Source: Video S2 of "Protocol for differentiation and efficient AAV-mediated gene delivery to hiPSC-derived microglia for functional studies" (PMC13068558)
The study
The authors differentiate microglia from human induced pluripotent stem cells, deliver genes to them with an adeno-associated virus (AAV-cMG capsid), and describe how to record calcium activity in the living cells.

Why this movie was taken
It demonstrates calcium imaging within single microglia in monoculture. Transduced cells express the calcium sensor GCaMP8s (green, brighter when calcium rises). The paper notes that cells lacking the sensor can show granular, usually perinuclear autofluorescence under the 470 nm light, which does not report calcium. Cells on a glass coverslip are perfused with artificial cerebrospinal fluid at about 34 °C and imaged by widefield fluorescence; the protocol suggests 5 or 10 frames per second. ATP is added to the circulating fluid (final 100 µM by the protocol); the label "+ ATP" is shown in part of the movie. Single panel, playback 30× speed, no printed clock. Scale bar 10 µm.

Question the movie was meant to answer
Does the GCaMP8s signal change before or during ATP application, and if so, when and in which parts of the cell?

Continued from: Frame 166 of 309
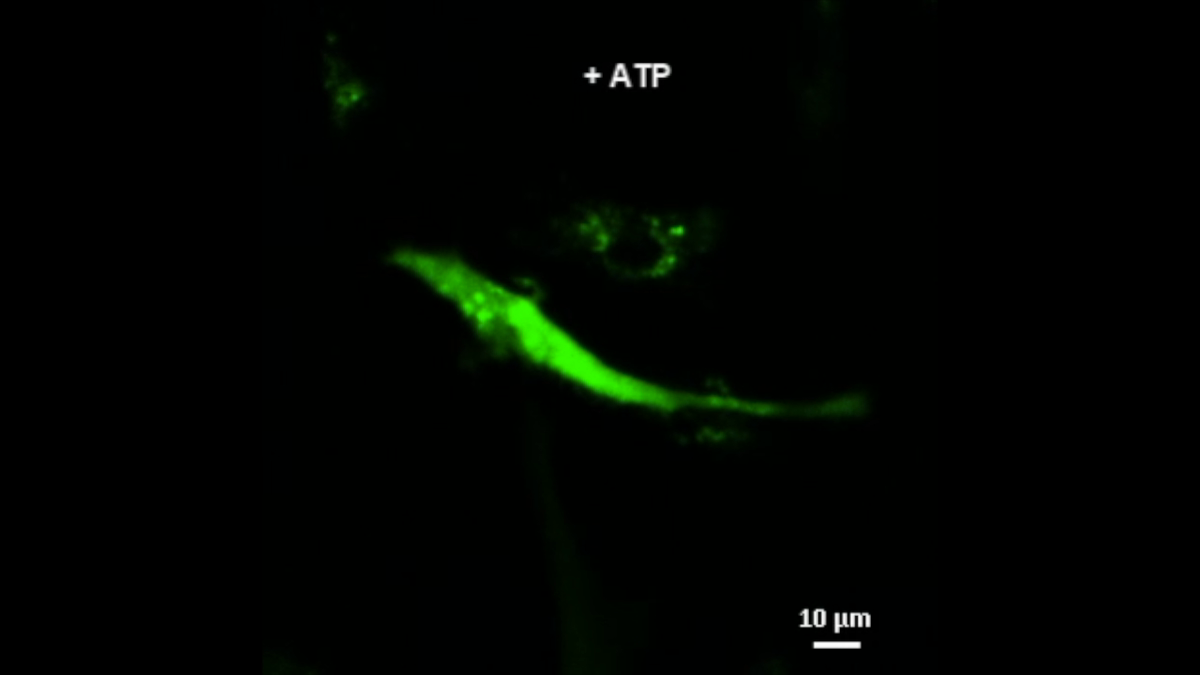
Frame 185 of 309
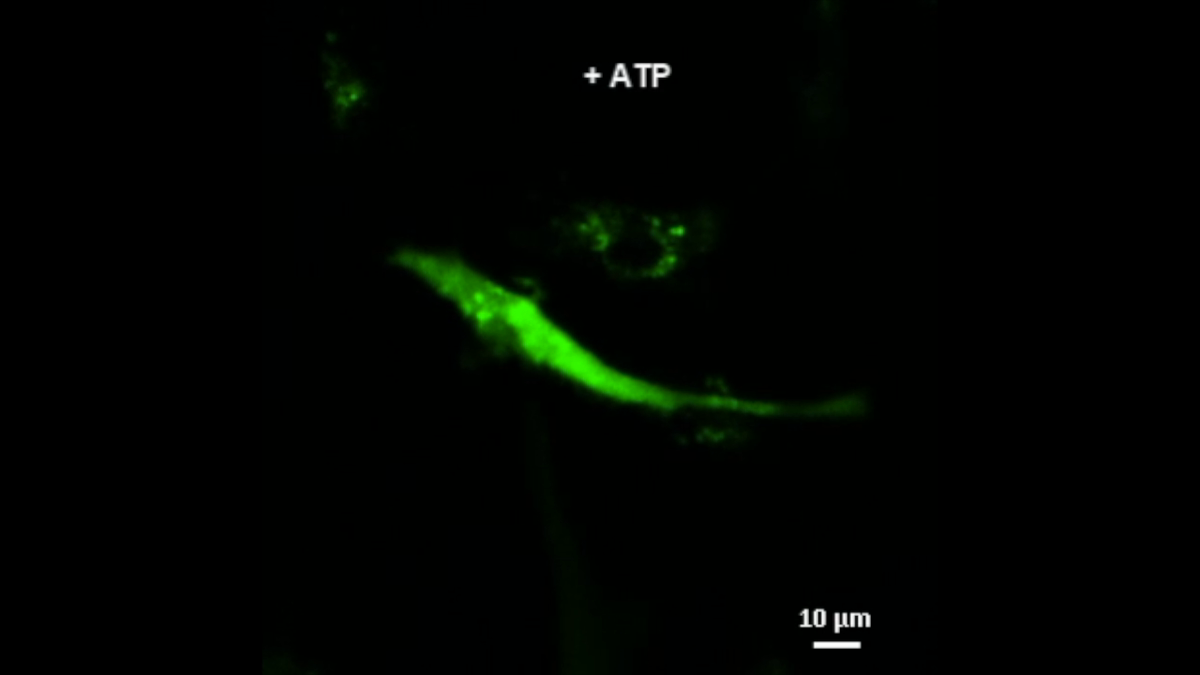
The microglia's calcium response is declining along the whole cell, even though the "+ ATP" label remains. GCaMP8s signal in the granule-rich half and the root of the process, which peaked before this interval, falls steadily by another 10–15%. The thick middle falls more slowly on the display, and uneven brightness appears inside what had looked uniformly bright, so its apparent plateau partly reflected saturation. The far tip, which peaked last, has already lost about a fifth of its signal. Each region therefore follows a prolonged rise and fall, with clearance now outpacing supply everywhere. The supply is probably weakening through receptor desensitisation, partial store depletion or ATP breakdown by surface enzymes; the movie cannot separate these.

The decline is shallow, and both halves of the body remain well above their pre-ATP level, so some entry or release must still be feeding them. In human iPSC-derived microglia the sustained phase after ADP depends largely on Orai1 store-operated entry (PMC8906810), which is a reasonable candidate here. The faint cell below also goes on dimming, although it never brightened.

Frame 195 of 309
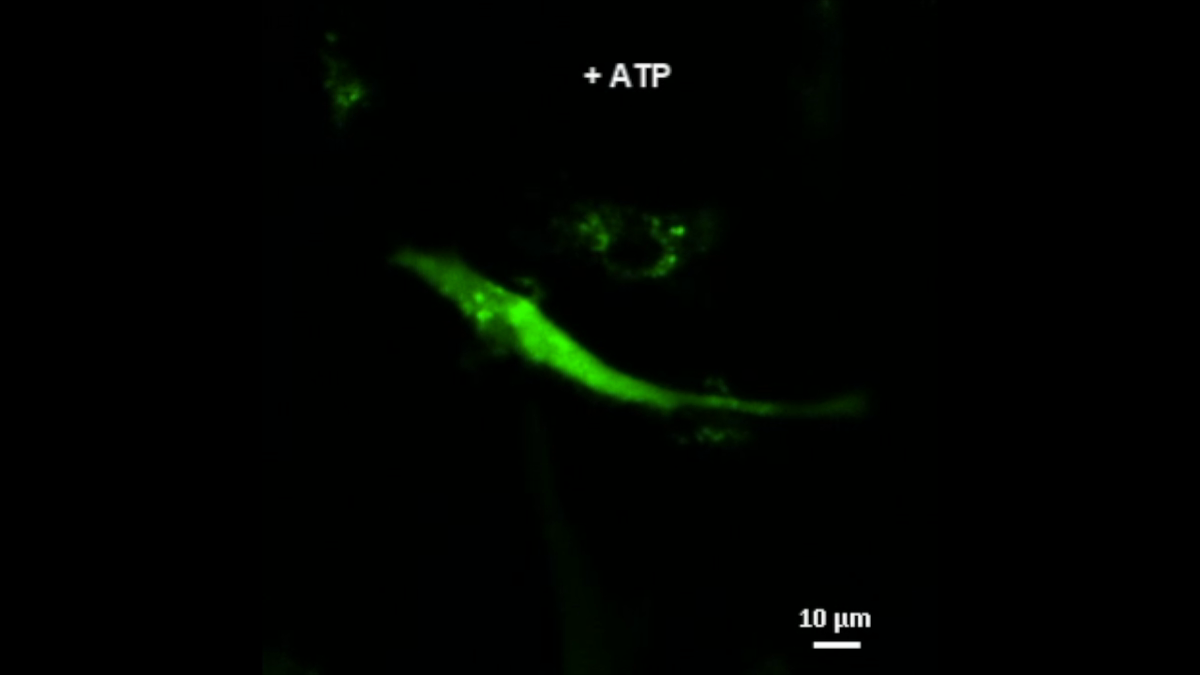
The microglia's calcium keeps falling under continued ATP, and the granule-rich half, which responded first, is now recovering fastest. GCaMP8s signal there drops by about a fifth in this interval, the smooth half and the root of the process by about a tenth, and the far tip by about a fifth. There is no rebound. Recovery is therefore not simply uniform: the region that led the rise also leads the return, as expected if each part of the cell runs through a response of similar length. Clearance probably acts along the whole length through plasma-membrane pumps and reuptake into the endoplasmic reticulum while the supply fades.

More of the smooth half leaves display saturation and shows patchy texture, probably organelles that exclude the sensor rather than separate calcium domains. The neighbour's granules lose only a percent or so, so a lamp or focus change does not explain the fall. Both halves of the body remain above their pre-ATP level, so recovery is partial.

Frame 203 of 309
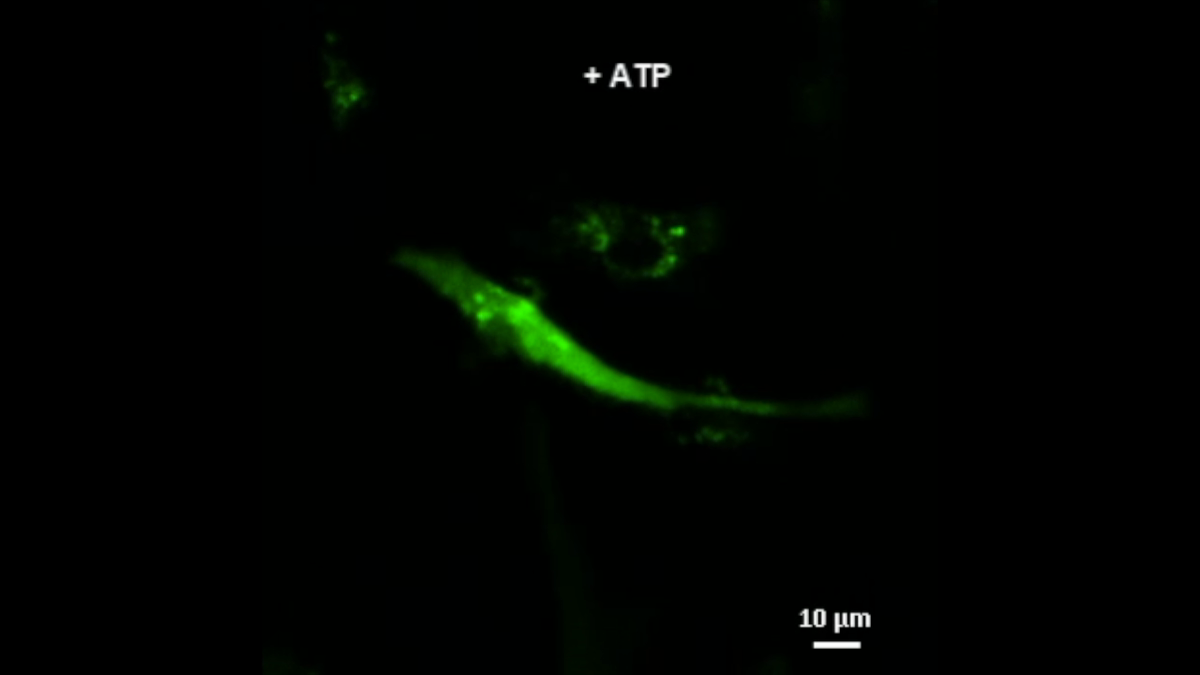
The microglia's granule-rich half is now back at about its pre-ATP calcium signal, while the smooth half is still elevated. GCaMP8s signal in the granule-rich half falls by another quarter and reaches its level before the label. The thick middle, the root and the near process also fall, by roughly 10–15%, but remain about 1.6 times their pre-ATP level. The relative difference across the border therefore widens, because the region that rose first is also the first to recover. There is no rebound or oscillation in any part, so repeated bursts of store release are not visible here. A shrinking sustained supply, such as residual P2X or store-operated entry, could still be feeding the smooth half, though the movie cannot identify the route.

As the cytosol dims, a bright patch beside the border and a smaller one in the thick middle stay in place and stand out more. They are probably thick, sensor-rich regions or autofluorescent granules being unmasked rather than new calcium hotspots, because neither brightens. The far tip has also returned close to its level before its ATP rise.

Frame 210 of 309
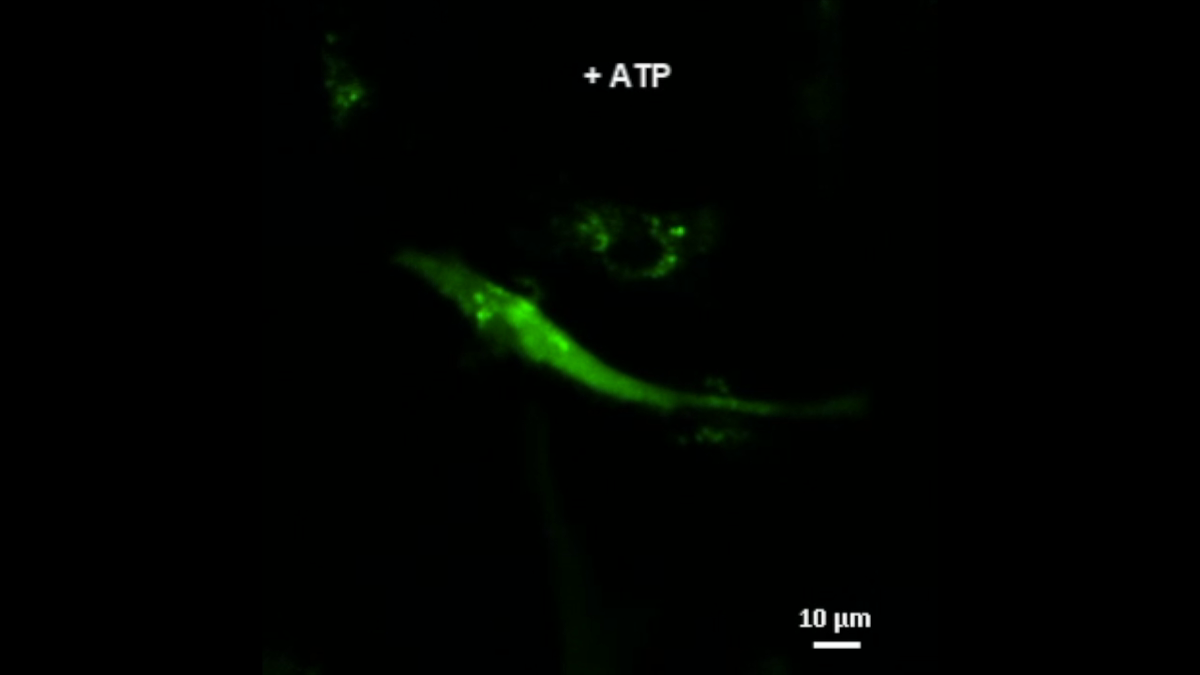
The microglia is still losing signal under continued ATP, and its two ends now fall below where they stood before ATP. GCaMP8s signal in the granule-rich half drops to about 0.9 of its pre-ATP level, and the tip falls below its own, while the thick middle and the root fall by nearly a fifth but remain about 1.3 times theirs. The smooth half is therefore still in the tail of its calcium response. In the granule-rich half, clearance back to rest can no longer be the whole explanation: resting calcium may have dropped below its earlier level, or the sensor itself may be giving less light through bleaching, quenching or a thinner cytosol.

The two bright patches in the smooth half both dim, but less than the cytosol around them, and the small one in the thick middle becomes more sharply outlined. Both probably combine autofluorescent granules with the sensor signal above and below them. The neighbour's granules hardly change over this interval.

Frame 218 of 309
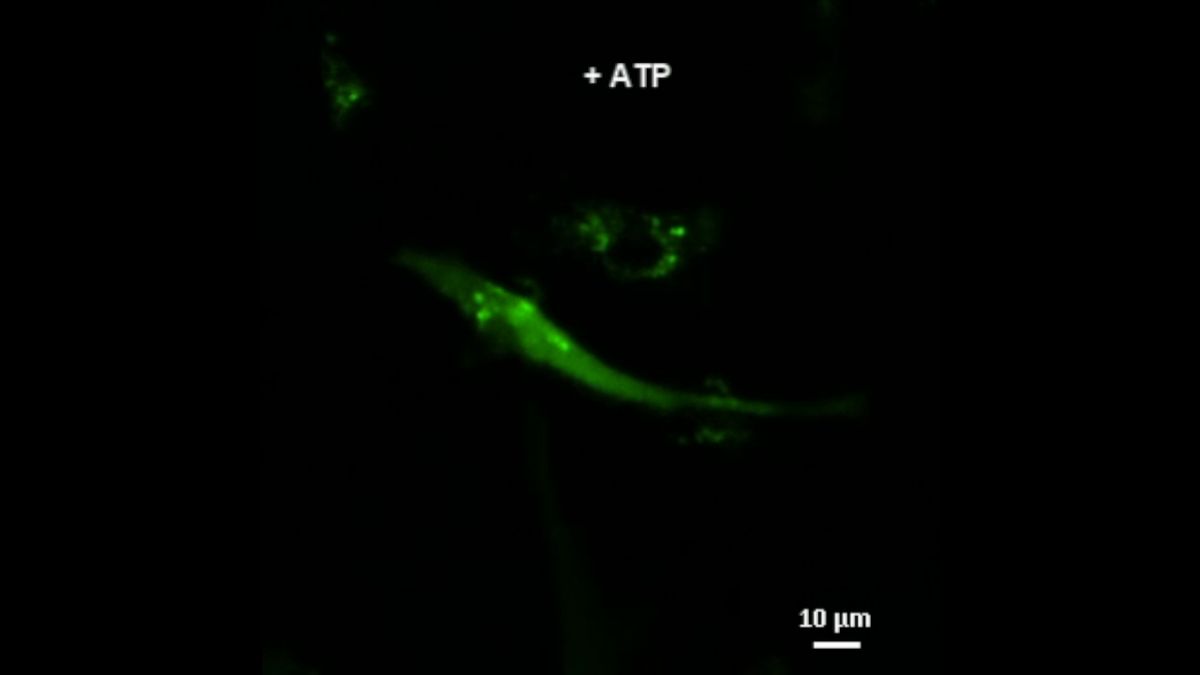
The microglia's smooth half has now also come back to its pre-ATP signal, without a second release event. GCaMP8s signal in the thick middle and the root of the process falls by about a quarter in this interval and meets its level before the label; only the near process and the patch beside the border remain slightly above theirs. By this measure the elevated phase is over. The return is gradual rather than a sudden stop, so it more likely followed a weakening supply, with pumps and reuptake just ahead of it, than an abrupt end of entry.

The granule-rich half keeps falling, to about two-thirds of its pre-ATP level, and the tip falls further too. A loss that continues past baseline suggests that something other than clearance of the ATP response is reducing the signal, such as lower resting calcium or less light from the sensor.

The small patch in the thick middle now looks like two adjoining spots, and the patch beside the border keeps a bright upper edge while its surroundings dim, so both probably contain autofluorescent granules.

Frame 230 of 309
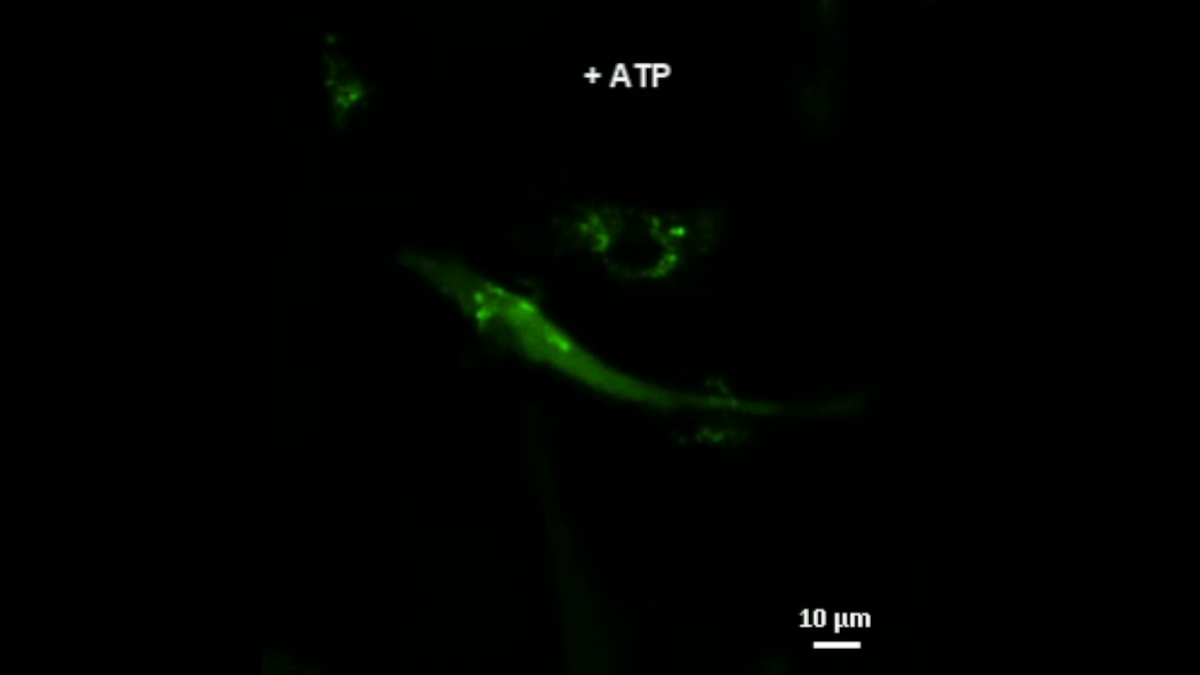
The microglia's sensor signal now falls below its pre-ATP level along the whole cell, so the decline has gone past recovery. GCaMP8s signal in the thick middle and the root drops to about three-quarters of the level before ATP, the near process slips just under its own, and the granule-rich half and the tip are near half of theirs. A residual calcium supply cannot explain this undershoot. Resting calcium may be lower than before, or the sensor may give less light. Simple bleaching at the resting rate is unlikely, because the thick middle lost almost nothing over the 110 frames before ATP; faster bleaching while the sensor was bright, a more acidic cytosol that quenches it, or a thinner cell remain possible.

The faint cell below has also lost about 40% of its signal since about the time of the label, without ever brightening, so a change shared by cells after ATP addition is worth considering.

The patch beside the border loses its diffuse glow, leaving a narrow bright streak along the cell's upper edge. It therefore probably combined sensor signal with underlying autofluorescent granules. The paired spots in the thick middle also persist.

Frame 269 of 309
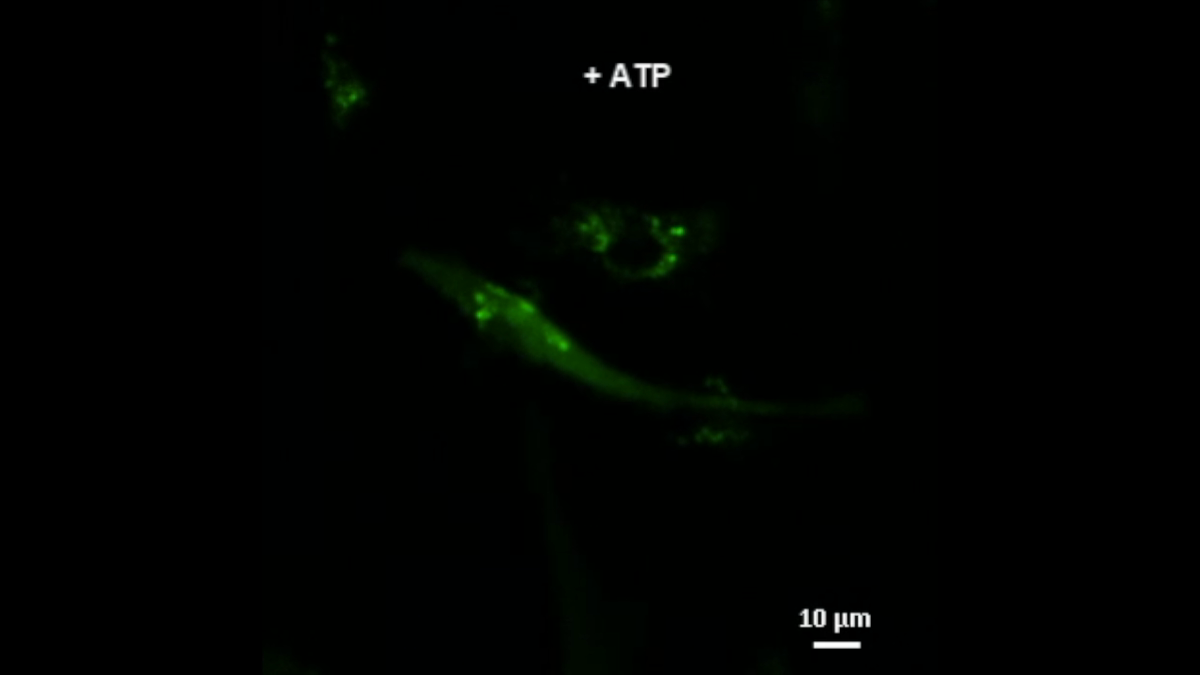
The microglia's signal settles at a low plateau under continued ATP. GCaMP8s signal in the smooth half falls most early in the interval, then changes little after about frame 250, with no rebound. The plateau lies well below the starting level: about half of the pre-ATP signal in the thick middle and root, and about 0.4 in the granule-rich half and the tip. A slowing fall is what pumps would give as calcium nears a steady level, but a steady level so far below the earlier rest means that resting calcium, sensor brightness or cell thickness has changed since ATP was added. The tapered end also draws in slightly, by perhaps 1–2 µm over the decline, so some local thinning is plausible.

The granules in this cell and its neighbours keep their sharpness and fade only slowly, as they have throughout, so focus loss is an unlikely cause.

The faint cell below has never brightened, but it has lost about 45% of its light, mostly between the label and about frame 195. Its loss cannot come from bleaching in a bright, calcium-bound state, so it may share a cause such as lower resting calcium or quenching with the main cell.

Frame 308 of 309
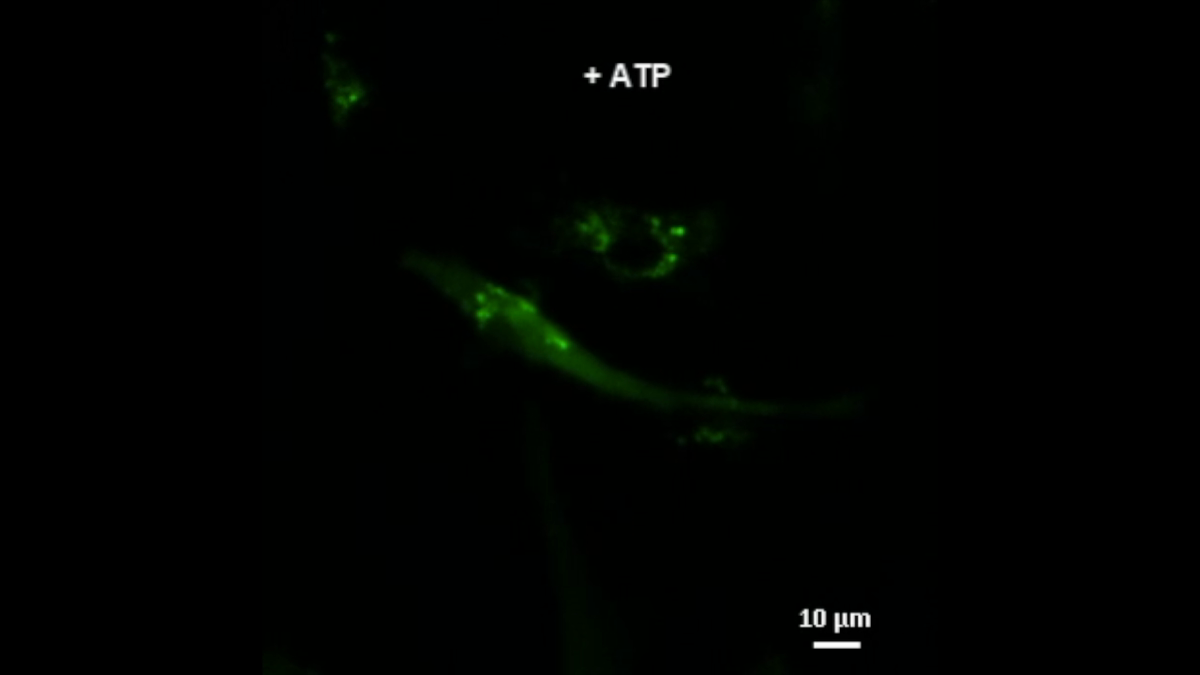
The microglia's body stays on its low plateau while ATP is still present, but its process gives one more local calcium transient. At about frames 290–292 GCaMP8s signal in a short middle segment of the process rises by about 80% in two or three frames, then fades over roughly ten. The segment keeps its position and the granules beside it do not change, so this is probably a local calcium release or entry rather than movement. It does not reach the body or the far tip. The sensor in the process therefore still reports calcium, and local activity like that seen before ATP has resumed or continued.

The thick middle, the root and the granule-rich half change little, at about half or less of their pre-ATP signal. The paired spots keep their place and the granules fade only slightly.

Over the movie, this cell showed local transients in the process tip and mid-process and a small step in the granule-rich half before the label. It then gave one prolonged response that began at the tapered end, crossed the body, and reached the far tip last. Whether calcium came from P2X entry or P2Y-driven stores remains open.

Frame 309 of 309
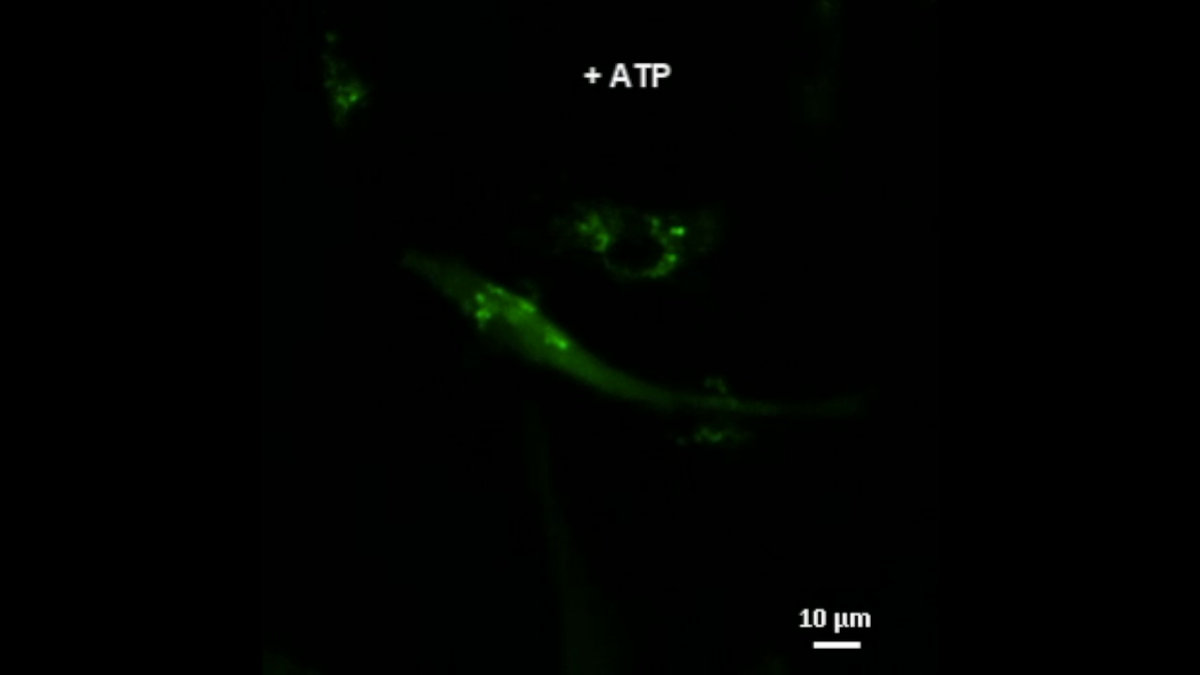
The microglia does not visibly change in this last step: GCaMP8s signal in the smooth half, granule-rich half, process and tip stays at its late level, and the granules keep their brightness and place. With only one frame elapsed, this adds little to the evidence that the signal has reached a low, steady plateau under ATP.

The movie therefore shows a quiet smooth half but an active process tip before ATP, a small step in the granule-rich half just before the label, then a delayed wave of calcium that travels from the tapered end to the far tip and decays to below the starting signal. The timing supports ATP as the trigger of the wave, but without a mock addition or receptor blockers, one cell cannot prove this or identify the calcium source.

